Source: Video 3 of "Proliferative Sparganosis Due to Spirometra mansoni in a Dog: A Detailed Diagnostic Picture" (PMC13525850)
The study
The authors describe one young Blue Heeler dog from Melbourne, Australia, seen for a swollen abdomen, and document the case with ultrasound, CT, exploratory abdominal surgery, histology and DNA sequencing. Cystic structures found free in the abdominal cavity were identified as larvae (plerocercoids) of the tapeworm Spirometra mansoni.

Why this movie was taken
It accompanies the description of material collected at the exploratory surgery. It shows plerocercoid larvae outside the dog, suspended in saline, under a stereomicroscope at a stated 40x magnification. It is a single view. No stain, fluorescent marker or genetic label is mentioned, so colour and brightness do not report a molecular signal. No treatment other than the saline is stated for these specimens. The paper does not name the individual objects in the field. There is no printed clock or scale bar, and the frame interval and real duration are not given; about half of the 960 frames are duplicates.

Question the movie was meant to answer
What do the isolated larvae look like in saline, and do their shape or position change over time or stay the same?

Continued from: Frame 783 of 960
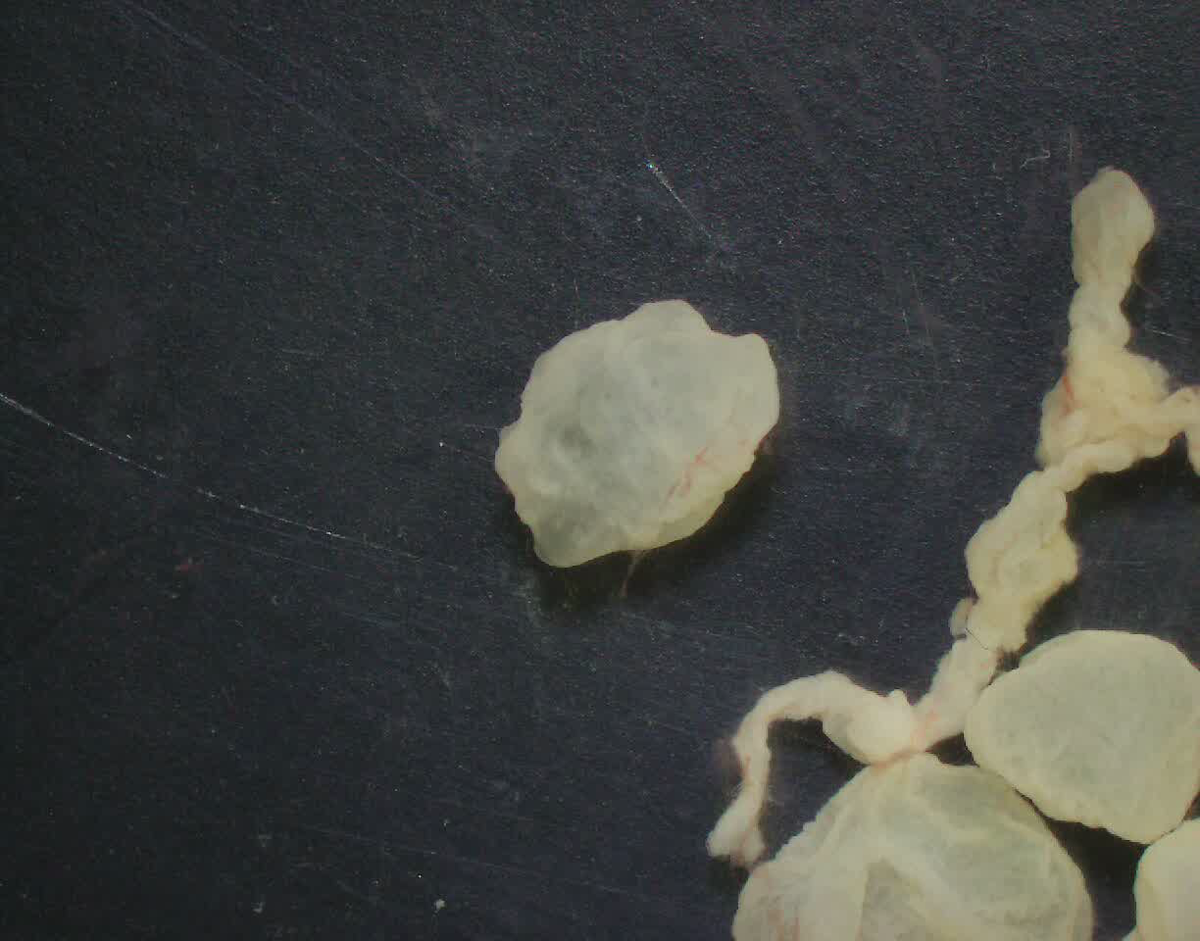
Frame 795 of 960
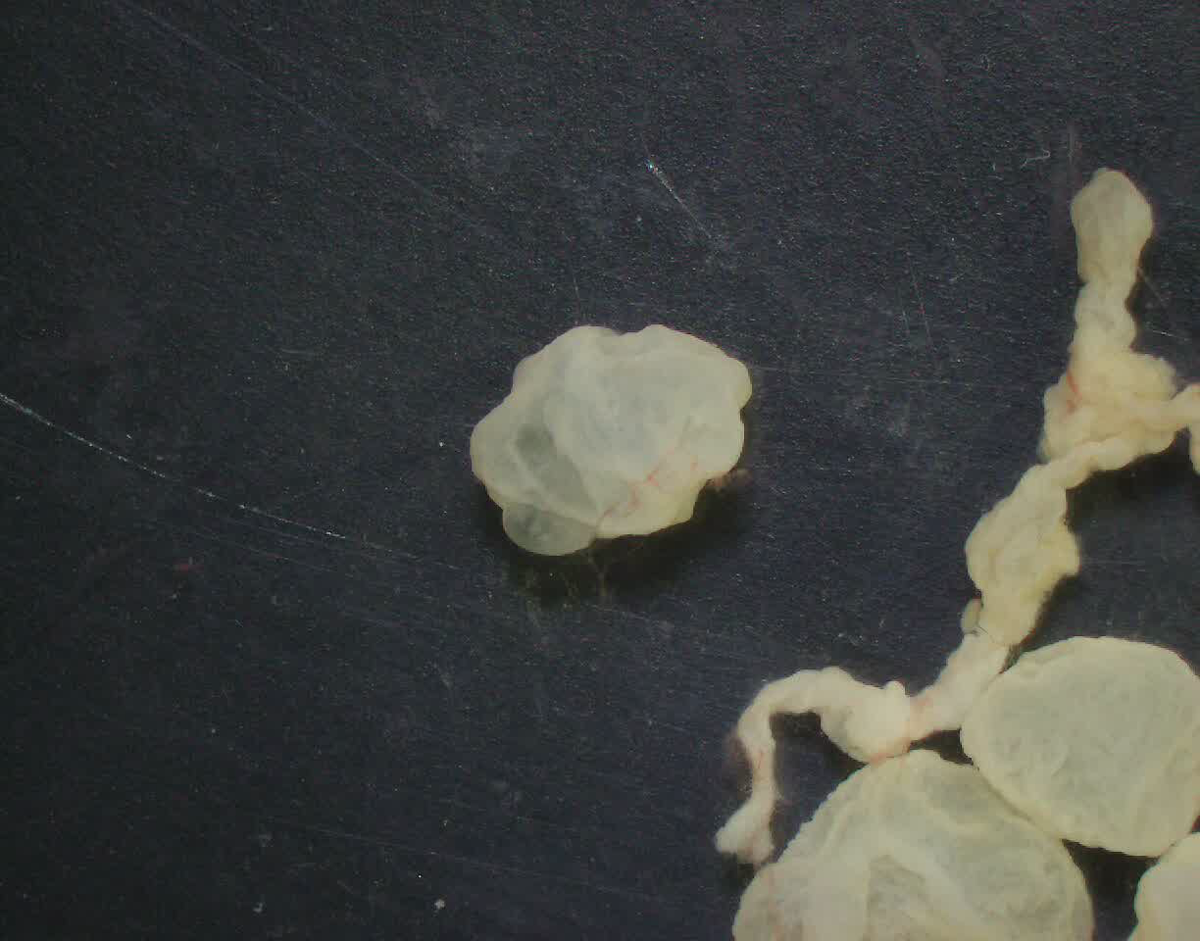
The sac has probably drawn its wall together again while the clear pocket in its main body comes farther into view, but this does not show the whole sac refilling. It holds almost still at first, with the small dark spot only slightly widening. Then the spot appears as a broader clear window, and a thin-walled bulge stands out beside the tuft-side flank. At the same step the sac's visible area falls by 12%. Fluid could have moved from contracting wall into this pocket, or rolling could have returned a hidden pocket to view; with the outline smaller, the open window is not evidence against fluid loss. The lobe's margin has gathered into rounded scallops, as contracting or slackened wall would.

The change comes in one step, so footage is probably missing. The streaks now show clear branches and the frayed tuft projects again, so the sac has rolled, and they still look like small host vessels in adherent tissue.

The adjacent rounded body has become rounder with a finely crinkled edge, and its larger neighbour's folds have shifted, so both may be contracting, or have tilted as the ribbon shifted.

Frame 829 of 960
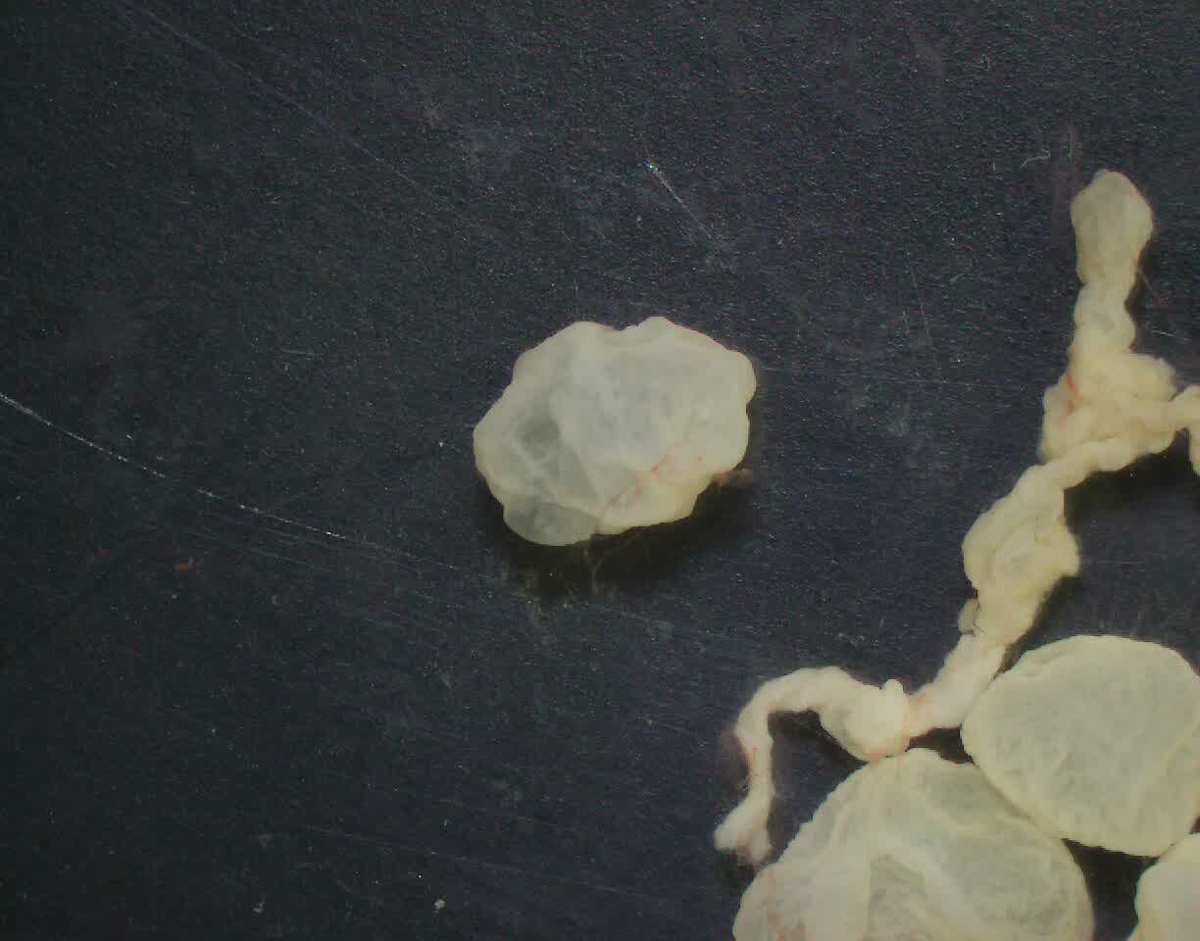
The sac is probably making only a slow, small adjustment, with wall beginning to gather again across the clear window in its main body. The window stays open but narrows a little as pale strands cross it, and the thin-walled bulge beside it projects slightly less. On the cleft-side flank, the shallow steps between scallops soften into a straighter slope, while the lobe's other rounded folds persist. Slight local shortening near the window with relaxation along that flank would do this.

The whole sac also shifts slightly away from its rounded neighbours, carrying its branched streaks and tuft along. A little rolling could therefore account for much of the change, and this interval adds only weak evidence for muscle activity. Its visible area holds steady, so no fluid loss is apparent here. The change is gradual, in contrast with the preceding jump, which supports missing footage there rather than a sudden contraction. The ribbon and rounded neighbours hold nearly still, with no clear contraction.

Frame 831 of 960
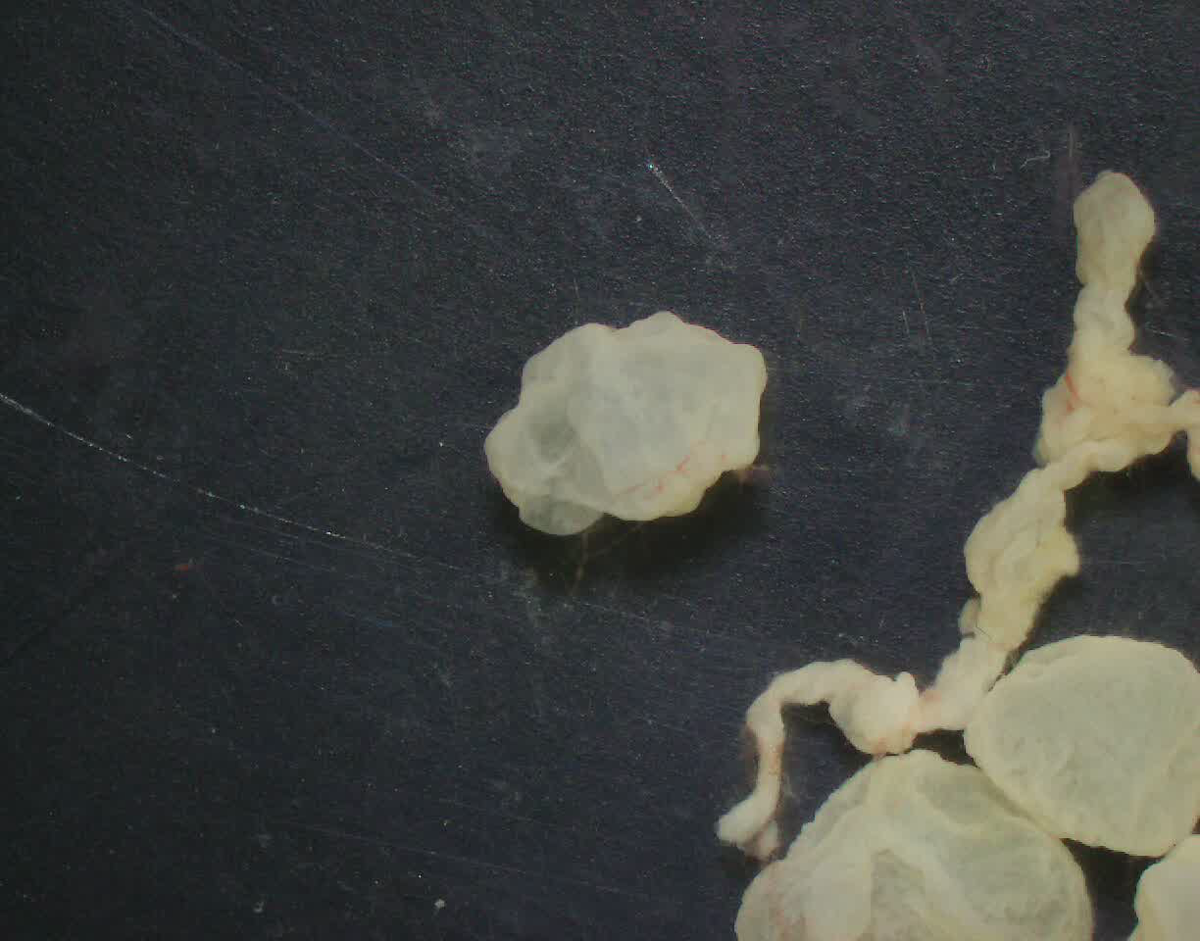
The sac has probably tightened its wall again around the main body, because the cleft-side slope that had just straightened is now notched and separates a rounded bulge at the main-body end from the rest. The clear window is smaller and hazier as pale wall gathers over it. On the tuft side, the thin-walled bulge is a little narrower and set off by a sharper step. A local band of circular fibres shortening around trapped fluid could do this. The visible area is about 5% smaller, so a little more fluid may have been lost, or the sac has turned slightly.

The change comes in one step, so footage is probably missing. The branched streaks lie nearer the tuft-side edge and more of the fine strand beneath shows, so the sac has also rolled slightly, which could account for part of the new notch. It has moved toward the ribbon, a different direction from its last small drift, so no sustained travel is shown. The ribbon's lower free end has swung too, probably with the saline, while the rounded neighbours hardly change.

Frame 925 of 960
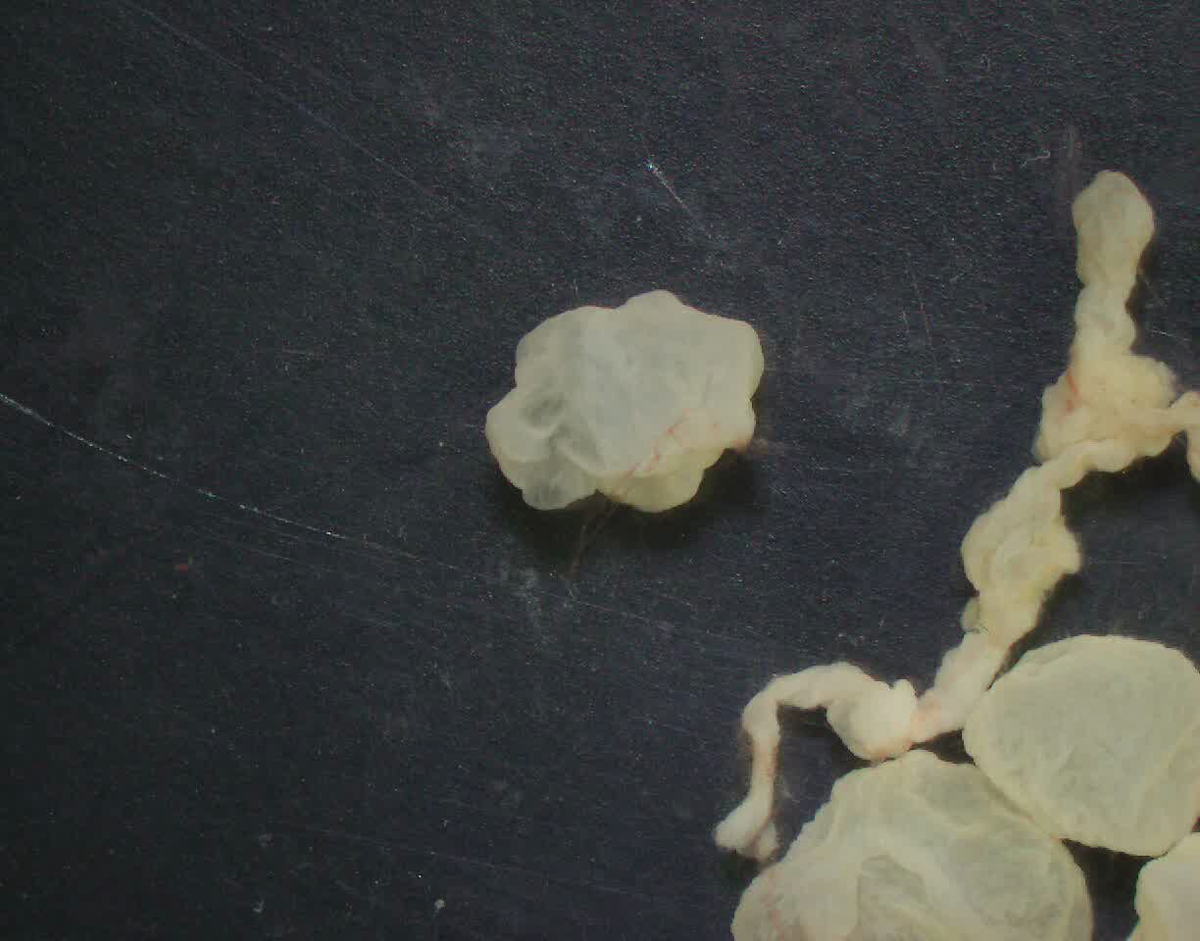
The sac is probably tightening several bands of its wall while slowly rolling, so fluid held between the bands pushes out as rounded bulges. The cleft-side notch deepens gradually and persists, so the last jump did not merely catch a fleeting fold. A pale fold also thickens across the clear window, dividing it, and the thin-walled bulge beside it becomes shorter and more angular. On the tuft-side flank, the rim of wall beyond the streaks widens, then late in the interval stands out as a rounded bulge between sharper notches.

The branched streaks move inward from that flank, so rolling must expose part of this bulge. Rolling explains less well why notches sharpen on both flanks together, which favours regional muscle shortening, though elastic folding remains possible. The sac also drifts steadily away from its rounded neighbours while they and the ribbon hardly move. Its own contractions may be shifting it, but such a small displacement does not establish crawling.

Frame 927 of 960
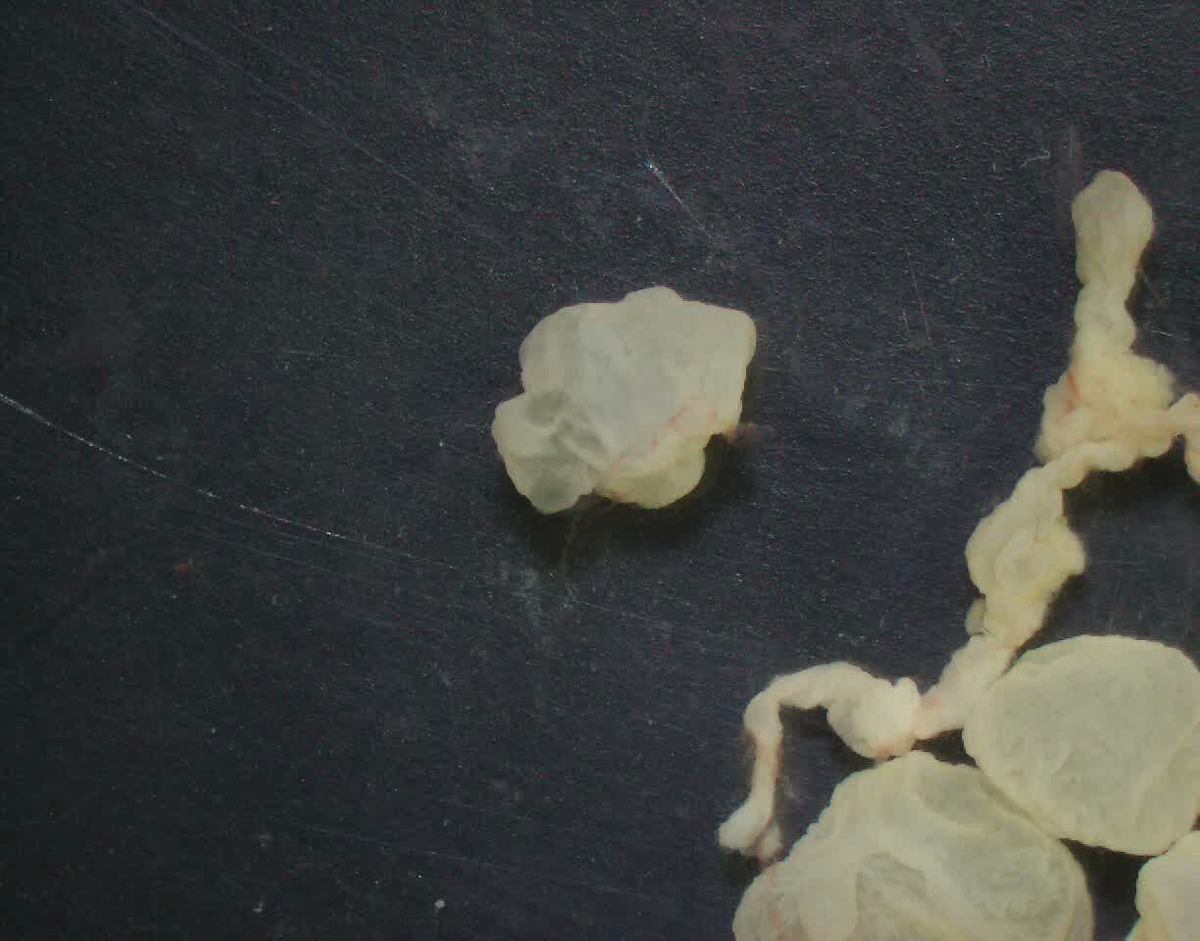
The sac has probably tightened the wall around its main-body end again, pinching it into a more distinct, fluid-filled bulge while other wall is pulled straight. The cleft-side notch is sharper, and several pale folds now cross the clear window where one had divided it, as gathered or infolded wall would. On the tuft side, the bulge beneath the streaks persists and the recess between it and the tuft has deepened. The end of the lobe beyond the tuft, which had been rounded and knobbed, now runs nearly straight to an angular corner. Smoothing in one region while another folds fits regional muscle activity.

The change comes in one step, with the visible area about 4% smaller, so footage is probably missing. The branched streaks lie closer to the flank and the tuft projects farther, so the sac has also rolled partly back, which could account for some of the straighter lobe. The deeper notch on the other side is harder to explain that way. The ribbon shifts slightly, probably with the saline, and the larger neighbour's internal folds change subtly, by contraction or tilting.

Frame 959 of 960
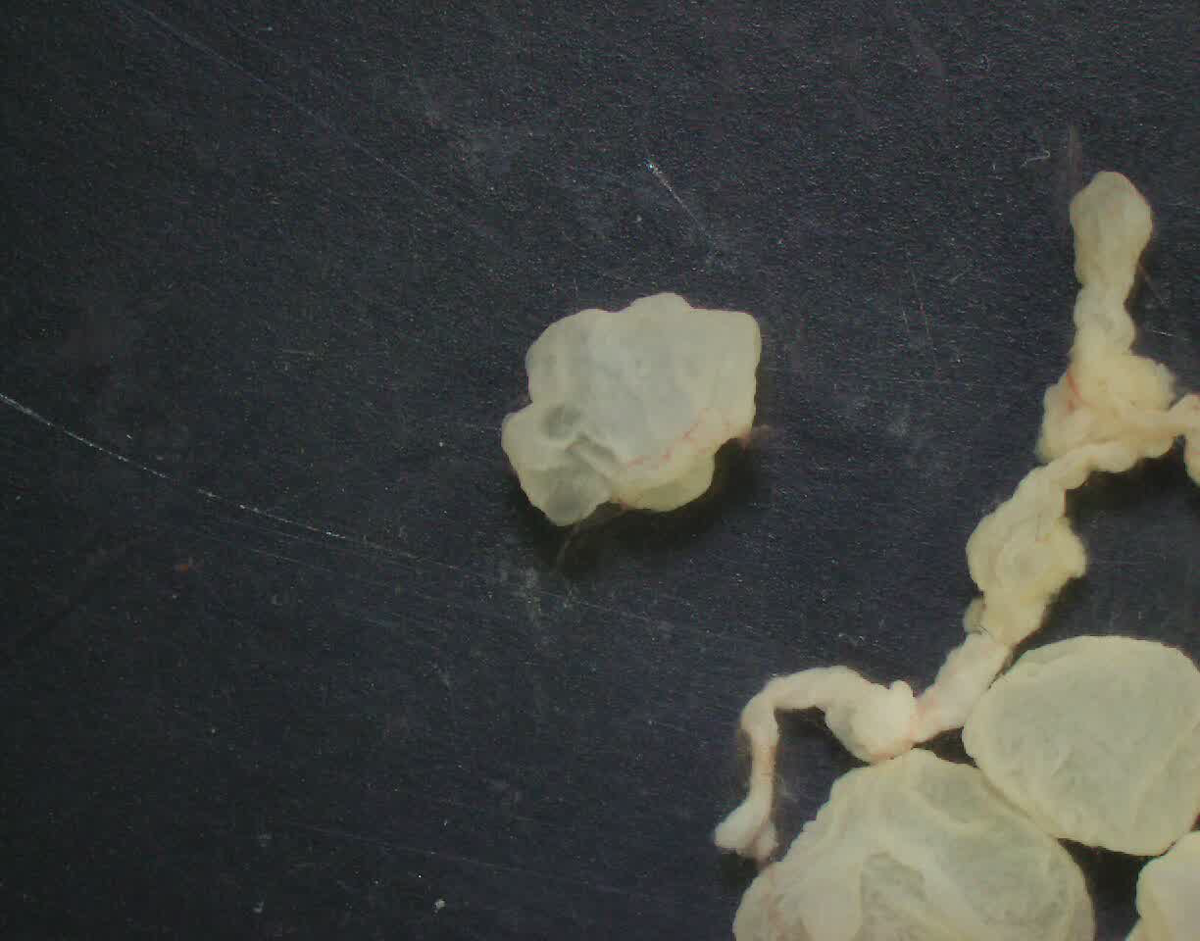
The sac is probably holding most of its contraction and making only a small, slow adjustment in the main-body end. The cleft-side notch and pinched bulge persist, while one clear pocket becomes a rounder, better-defined spot between pale folds. The rounded bulge beneath the streaks projects less, as minor wall shortening over trapped fluid could do. The tuft shortens and the fine strand shows more, so slow rolling may explain much of this. The sac also drifts back slightly toward the ribbon, which, like the rounded neighbours, barely changes.

Over the whole movie the sac folds and smooths locally again and again without sustained travel, but it does not refill: its visible area ends at about 36% of the start. That answers the movie's question for this one body: its shape and position do change in saline. Regional muscle activity in a living larva most likely drives the shifting folds, while the steady shrinkage probably also involves fluid leaving the body, squeezed out or leaking. The largest changes came in steps with probable missing footage and rolling, so contraction rate cannot be read. The other bodies' identity and viability remain unsettled.

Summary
A plerocercoid moves by contracting muscle around a soft, fluid-rich interior, without a rigid skeleton (known from other work). In this movie, the central sac probably does this while also losing fluid. It starts swollen and translucent (frame 1), becomes nearly round by frame 123, and is pinched into an opaque lobe and a clear main body by frames 179–301. The lobe's margin bunches around frame 309, smooths by 439, bunches again by 491 and smooths by 493. Clear bulges form along one flank by 613. The main body, distended until 661, is buckled at 663; its clear pocket nearly closes around 767, shows again by 783–795 and is divided by folds by 925–959.

Local folds reverse, but the overall trend does not. The sac's visible area falls to about 81% at frame 181, 54% at 493, 42% at 663 and 36% at the end, with no rebound above about 6%. Its clear region shrinks from nearly half of the outline to a few percent. Part of the decline is gradual, before frame 661, but the largest drops come at abrupt steps, and after 663 all of the net decline does. Keeping its volume would require the sac to become nearly three times deeper, so net fluid loss is likely, though depth is not seen. The ribbon and rounded neighbours shift but keep their size. Real durations are unknown.

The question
Partly answered. The isolated material includes a translucent, folded sac, denser rounded bodies and a knotted ribbon, although which are whole larvae is not established. The companion surgery movie shows many similar pale, fluid-filled bodies, which the authors caption as plerocercoids. In a cat with S. mansoni, larvae were also motile and irregularly shaped rather than simple ribbons (PMC11031918). The sac clearly changes shape and shifts modestly in position without sustained travel: compare frames 1, 301, 613, 795 and 959. Gradual changes within 3–179, 319–491 and 493–613 show that reshaping is not just a product of missing footage. Different regions folding and smoothing at different times makes living muscle the likeliest cause of the folds, but elastic collapse of a leaking wall and rolling are not excluded. Directed crawling is not shown. Abrupt steps, as at 491–493 and 661–663, prevent any contraction rate from being read.

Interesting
1. The sac loses almost two thirds of its visible area and turns opaque while its neighbours keep their size. Muscle may be squeezing fluid out, or fluid may be leaving through a leak or by osmosis as the stretched wall recoils. Excretory canals are one possible exit, since they were enlarged in the cat larvae (PMC11031918), but this is a guess. The shrinkage is clear; its cause is uncertain. Side-view or volumetric imaging, dye-leak tests and salines of different osmolarity, with and without a muscle relaxant, would separate these.

2. Branched, blood-tinted streaks and a frayed tuft travel with the sac's wall. Host vessels in adherent tissue are probable, so the larva may be deforming a thin host covering, or a host capsule may form the wall itself. Histology with host endothelial and tapeworm tegument markers would tell.

3. Bodies in the same dish differ in activity: the sac reshapes strongly, while the rounded bodies show only doubtful changes, partly from sliding and contact, and the ribbon mostly drifts. They could be resting larvae, dead larvae or host tissue; I am unsure. Individual DNA typing, viability staining and warming to dog body temperature would test this.

